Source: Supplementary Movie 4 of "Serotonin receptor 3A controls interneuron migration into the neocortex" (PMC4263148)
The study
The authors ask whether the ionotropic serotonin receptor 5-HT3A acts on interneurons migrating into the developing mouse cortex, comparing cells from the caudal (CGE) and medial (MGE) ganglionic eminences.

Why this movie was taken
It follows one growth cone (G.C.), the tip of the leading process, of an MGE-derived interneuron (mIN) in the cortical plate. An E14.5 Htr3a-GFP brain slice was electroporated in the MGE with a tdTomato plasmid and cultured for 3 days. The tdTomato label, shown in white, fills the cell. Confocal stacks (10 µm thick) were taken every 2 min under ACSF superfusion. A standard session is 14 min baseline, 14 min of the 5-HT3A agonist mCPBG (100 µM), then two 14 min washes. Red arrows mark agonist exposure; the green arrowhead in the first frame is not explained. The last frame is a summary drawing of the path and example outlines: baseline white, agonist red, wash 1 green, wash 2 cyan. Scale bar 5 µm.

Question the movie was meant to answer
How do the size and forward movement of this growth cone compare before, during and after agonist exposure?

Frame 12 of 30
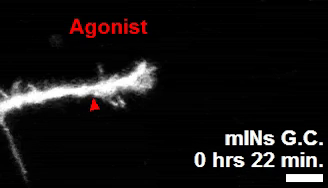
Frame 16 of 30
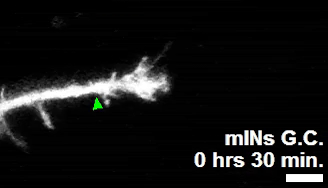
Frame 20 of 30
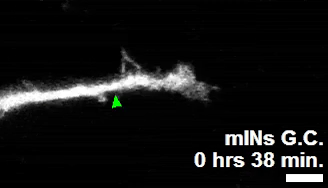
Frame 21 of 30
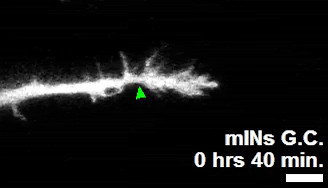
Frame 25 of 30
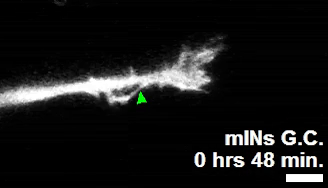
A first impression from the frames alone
A protrusive site stays nearly fixed in the tissue for about 34 min after the growth cone passes. Seen: this flank stretch is protrusive in every frame from 22 to 56 min while staying within about 2-3 µm of the same tissue position. It goes from side filopodium (22-24 min) to broad web (26-28), nub (30), filopodium (32-34), loop (36), stub (38), loop (40), spike (42), forked or hooked process (44-52), tuft (54) and two-stranded protrusion (56). Neighbouring shaft is mostly smooth late in the movie. The notes describe these as separate events. Inference: they may share one origin, such as a retained adhesion, a local actin-nucleating patch or a stalled interstitial branch left behind by the cone. Known: migrating interneurons branch their leading process, usually by splitting near the tip, so a long-lived lateral site would be a different route. The site begins during agonist exposure, but one case cannot link it to the drug.

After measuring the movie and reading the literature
Side sprouts persist behind an advancing growth cone
In one migrating brain interneuron, a small patch on one side of its leading stalk kept sprouting at nearly the same place for about half an hour after the growing tip had moved on, most likely an ordinary long-lived side branch.

What could not be tested comes first. This is one cell, seen as a saturated projection without depth, without actin or adhesion markers and without the green channel. The cause is therefore open.

The observation itself holds. On the lower flank a patch at 13-17 µm stays protrusive from 22 to 56 min while the tip advances from about 21 to 40 µm. It is clearly separate from the growth cone only after 30 min. In those 14 frames it is occupied 14 times, against a 95th percentile of 10-11 for random placement. Thinning to 8 min spacing removes significance, so I claim one persistent, remodelling site, not many independent births. Frames 22-27 look like a single hooked process.

It is not unique. A second patch about 8 µm further back on the same flank came and went between 6 and 42 min and then fell silent. In the one other growth-cone movie, a CGE-type cell has a side process at one bend in 29 of 29 frames, starting before agonist. Stills of a knockout cell show a small bump at a similar place at two times. A drug effect is unlikely.

The best account is ordinary: an interstitial side branch. In migrating MGE interneurons these form about once an hour and last 28.8 min on average, so this one is typical. The first reader's suggestion of a route different from known branching is not supported.

Two causes are possible and neither is shown. First, axons are reported to keep growth-cone remnants at paused points that later branch, and this site did lie inside the cone during a stall at 16-28 min. But when I compared tip dwell with later protrusion along the whole shaft, only one of five offsets on the lower flank was borderline (r=0.47, p=0.05, uncorrected), and on the upper flank the relation was negative. Second, Fig. 3c appears to show the same cell with its green neighbours. The site's protrusion overlaps a thin GFP+ fibre at 32' and 46', and the second site's overlaps another at 32'. These are projected overlaps; chance overlap could not be tested, the second site stopped although its fibre remained, and the movie 3 process has no evident partner.

The paper measures cone area and speed; the figure shows the site without marking it, and the passages, Fig. 3 and Supplementary Fig. 5 that I read do not discuss it. This is a new example of a known structure, of modest interest. The two-colour stacks with depth, across the 12 mIN cones, would decide the contact question.

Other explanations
1) Chance clustering of unrelated filopodia, about 0.1: against, 14/14 versus 95th percentile 10-11; for, not significant at 8 min sampling. 2) Special cell-intrinsic actin-nucleating patch or retained adhesion (the reader's idea): not separable from the best explanation without markers; no evidence for or against here. 3) GFP bleed-through or another labelled fibre, about 0.03: the bright vertical GFP process has no counterpart below the shaft in frame 23, and Methods state channel-series imaging. 4) Agonist-induced, about 0.05: site B and the movie 3 process precede agonist; mIN cones did not respond on average, although that measured size and speed, not side protrusions. 5) Alignment artefact, about 0.02: the upper flank lacks the band.

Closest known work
Nearest opened: PMC7642122: interstitial side branches on migrating MGE interneuron leading processes, 1.18 per h, kept 28.77 ± 2.53 min; same cell class, structure and lifetime. Left as new: only the finer 2 min view of shape changes at one site and the projected overlap with GFP+ fibres. PMC8440873 (opened): review; paused points of axons contain growth-cone remnants that act as branch precursors, citing Szebenyi 1998 (PMC6793021, tried, not in the open collection). PMC8714070 (opened): collateral versus splitting precursors in hippocampal neurons. PMC11412908 (opened): leading-process dynamics, no matching site in passages read. PMC3049770, PMC3788765 (abstracts only): filopodial contacts in dendrites.

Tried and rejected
Repeated independent initiation: not supported (8 min sampling p=0.08-0.42). Growth-cone pause as the cause: tested, weak and not seen on the other flank, so lowered. Contact with a GFP+ fibre as sufficient cause: contradicted by site B falling silent. Drug link and bleed-through: rejected. Landmark registration in full 2D, automatic side-process detection and phase correlation in movie 3: failed. Chance-overlap test for GFP fibres: could not be run, as the green channel is not in the movie. The reader's 'different route' from known branching: rejected, interstitial branching is one of two described routes.

